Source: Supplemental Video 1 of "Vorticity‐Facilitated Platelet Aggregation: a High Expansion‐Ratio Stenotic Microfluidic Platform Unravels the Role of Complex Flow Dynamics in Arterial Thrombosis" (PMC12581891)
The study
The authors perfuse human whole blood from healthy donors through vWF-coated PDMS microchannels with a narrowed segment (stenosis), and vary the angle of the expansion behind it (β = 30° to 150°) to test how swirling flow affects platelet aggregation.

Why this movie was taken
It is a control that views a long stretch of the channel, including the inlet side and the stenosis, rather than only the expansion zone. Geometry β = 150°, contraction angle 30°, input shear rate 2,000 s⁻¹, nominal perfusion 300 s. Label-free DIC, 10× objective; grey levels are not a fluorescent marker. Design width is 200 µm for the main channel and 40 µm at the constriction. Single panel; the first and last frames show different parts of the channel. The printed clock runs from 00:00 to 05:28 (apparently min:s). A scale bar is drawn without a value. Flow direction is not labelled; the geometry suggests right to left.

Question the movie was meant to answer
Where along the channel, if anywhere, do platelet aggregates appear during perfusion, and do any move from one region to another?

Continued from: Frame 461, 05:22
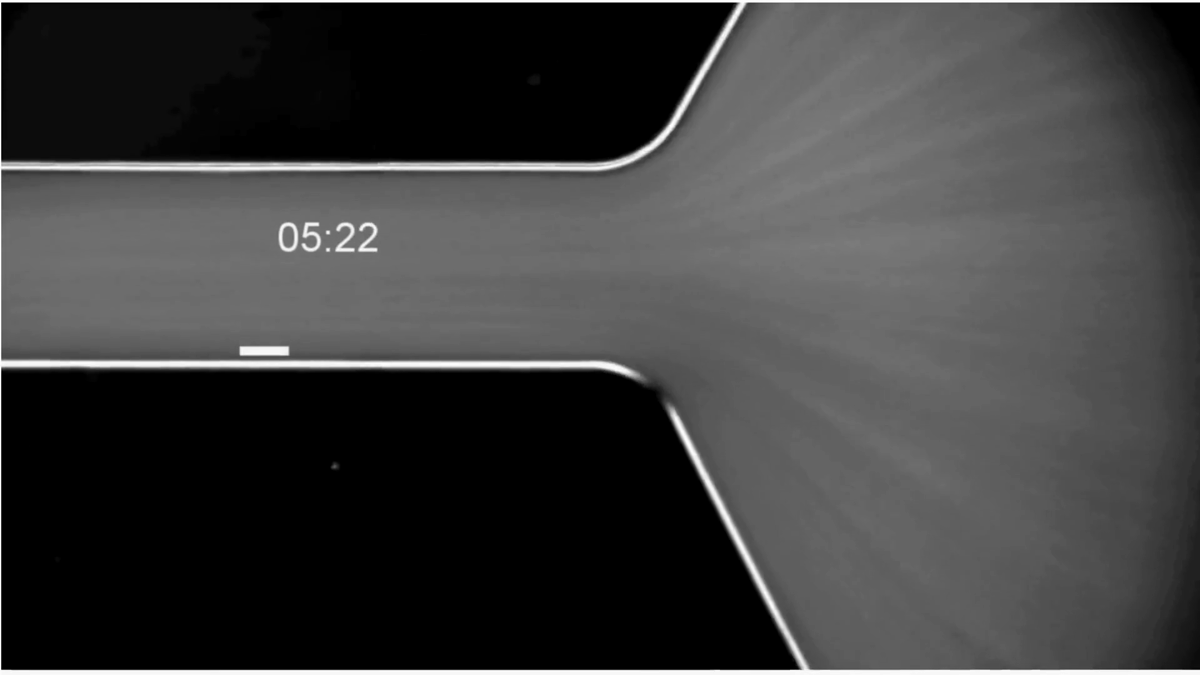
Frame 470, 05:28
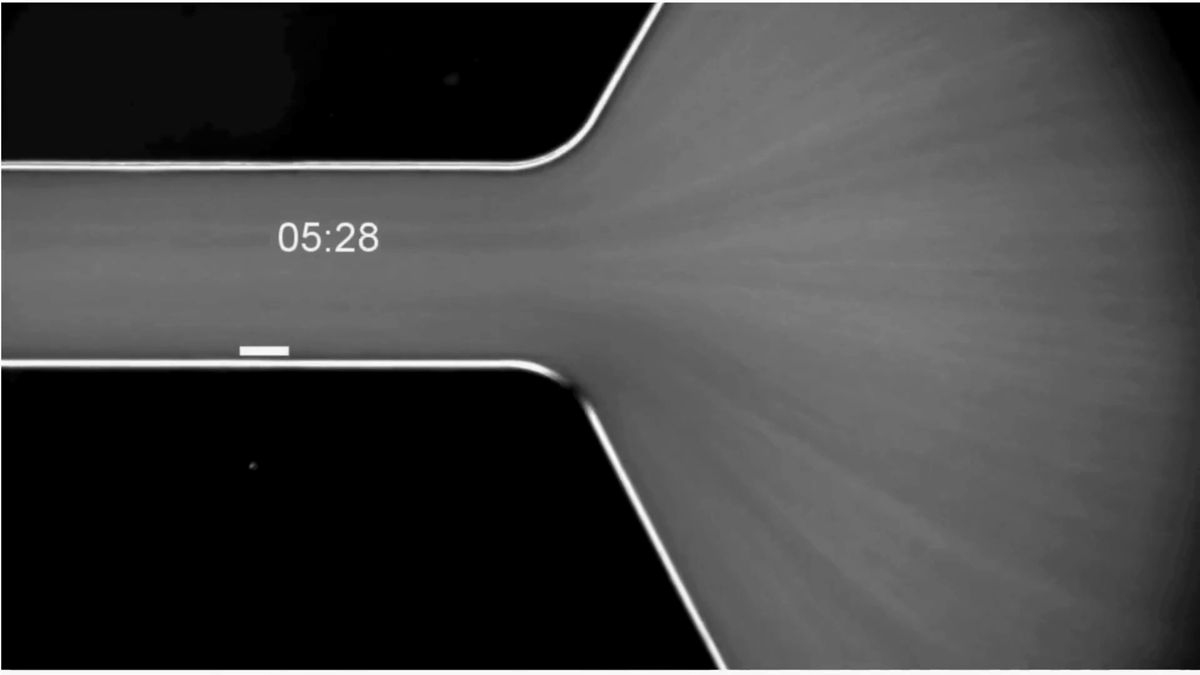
Blood is still flowing through the entrance at the end of the movie, and platelets have built no visible aggregate there. Once the view comes to rest at about 05:25, the pale and dark lanes keep changing in position and strength, so moving blood must be redrawing them, probably as red-cell density varies along converging streamlines. The lanes are therefore less steady than I said at 05:22, but they stay open, with no eddies at the corners to retain cells.

The dark zone beside one corner persists while the lanes change. It may combine DIC shading at the wall with a local difference in cell density; it gains no grain or edge that would suggest a thrombus. The break in the wall outline also stays unchanged.

Overall, large platelet aggregates were confined to the expansion, most durably at the throat lips, while the inlet wall near the contraction gained only fine fixed specks. No transfer between regions was seen, favouring local assembly, although small or fast emboli could be missed and the entrance was viewed only late.

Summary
Platelets in flowing whole blood probably build aggregates just behind the throat, where high shear gives way to deceleration and recirculation. From other work, GPIb catches platelets on stretched vWF and mechanically primed αIIbβ3 then links them more stably (PMC11494109); this unlabelled movie shows neither molecule. At 00:00 blood already circulates in both expansion pockets, with granular material in their deep corners. A coarse rim forms along one pocket's jet edge by about 00:21, breaks up near 00:38, and re-forms by 01:20 before swirling returns by 01:27. The clump on that pocket's throat lip survives these changes, about 16 µm deep. The opposite lip carries a distinct clump by 01:41 and matches it by about 02:02. From about 02:16 both grow, to about 25–27 µm at 02:43 and 30–32 µm at 03:25. The leading clump then jumps to about 47 µm by 03:53, and the opposite one follows by 04:47. Both then fluctuate, peaking near 55 µm (04:36) and 51 µm (05:00) before shrinking, and remain attached at 05:11. Fine fixed specks slowly accumulate on one straight inlet wall. The view then moves past the contraction along a straight stretch (05:13–05:18) to a flared mouth, probably the inlet, where blood converges without visible eddies or aggregates through 05:28.

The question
Large aggregates appear only in the expansion pockets, most durably on the two downstream throat lips; 02:43, 03:53 and 04:47 show this best. The contraction and throat passage stay visibly clear, and the nearby straight wall gains only specks a few micrometres deep, probably small platelet deposits. The entrance is clear when viewed at 05:19–05:28. No aggregate is seen moving between regions, which favours local assembly. The authors' companion movie at 5,000 s⁻¹ shows long aggregate tails stretching from a lip away from the throat, which supports the inferred flow direction and shows that large tails would be recognizable; none appears here. The location question is answered fairly clearly for large aggregates, but the transfer question only partly. Single platelets and fast emboli would be missed, wall detail blurs while the view is moving, the entrance was not watched during growth, and most of the downstream channel is outside the view.

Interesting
1. Early rims vanish within seconds while lip clumps survive, and later the clumps themselves gain and lose a loose outer layer. Platelets may pass from reversible GPIb–vWF tethering to stable αIIbβ3 linkage in the core. The persistence is clear, the mechanism a guess. Label platelets and block αIIbβ3: rims should still form, but lasting clumps should not.

2. The gaps behind the aggregates stay mostly black from about 03:31 to 04:05, later admitting an arc and streaky material. The aggregates may exclude red cells and leave plasma that retains agonists. I am moderately confident of the partial screening, less so of plasma, since dense packing could also look dark. Label red cells and plasma separately, then measure dye washout.

3. One pocket leads at first, but the lag is gone by about 02:02; afterwards each mound grows in separate steps. Small lip or coating differences, or jet bias, could set when aggregation starts, with similar flow later limiting size. The early lag is visible, but one run cannot show a consistent cause. Repeat across chips, flip the chip, map the vWF coating, and track flow with beads.

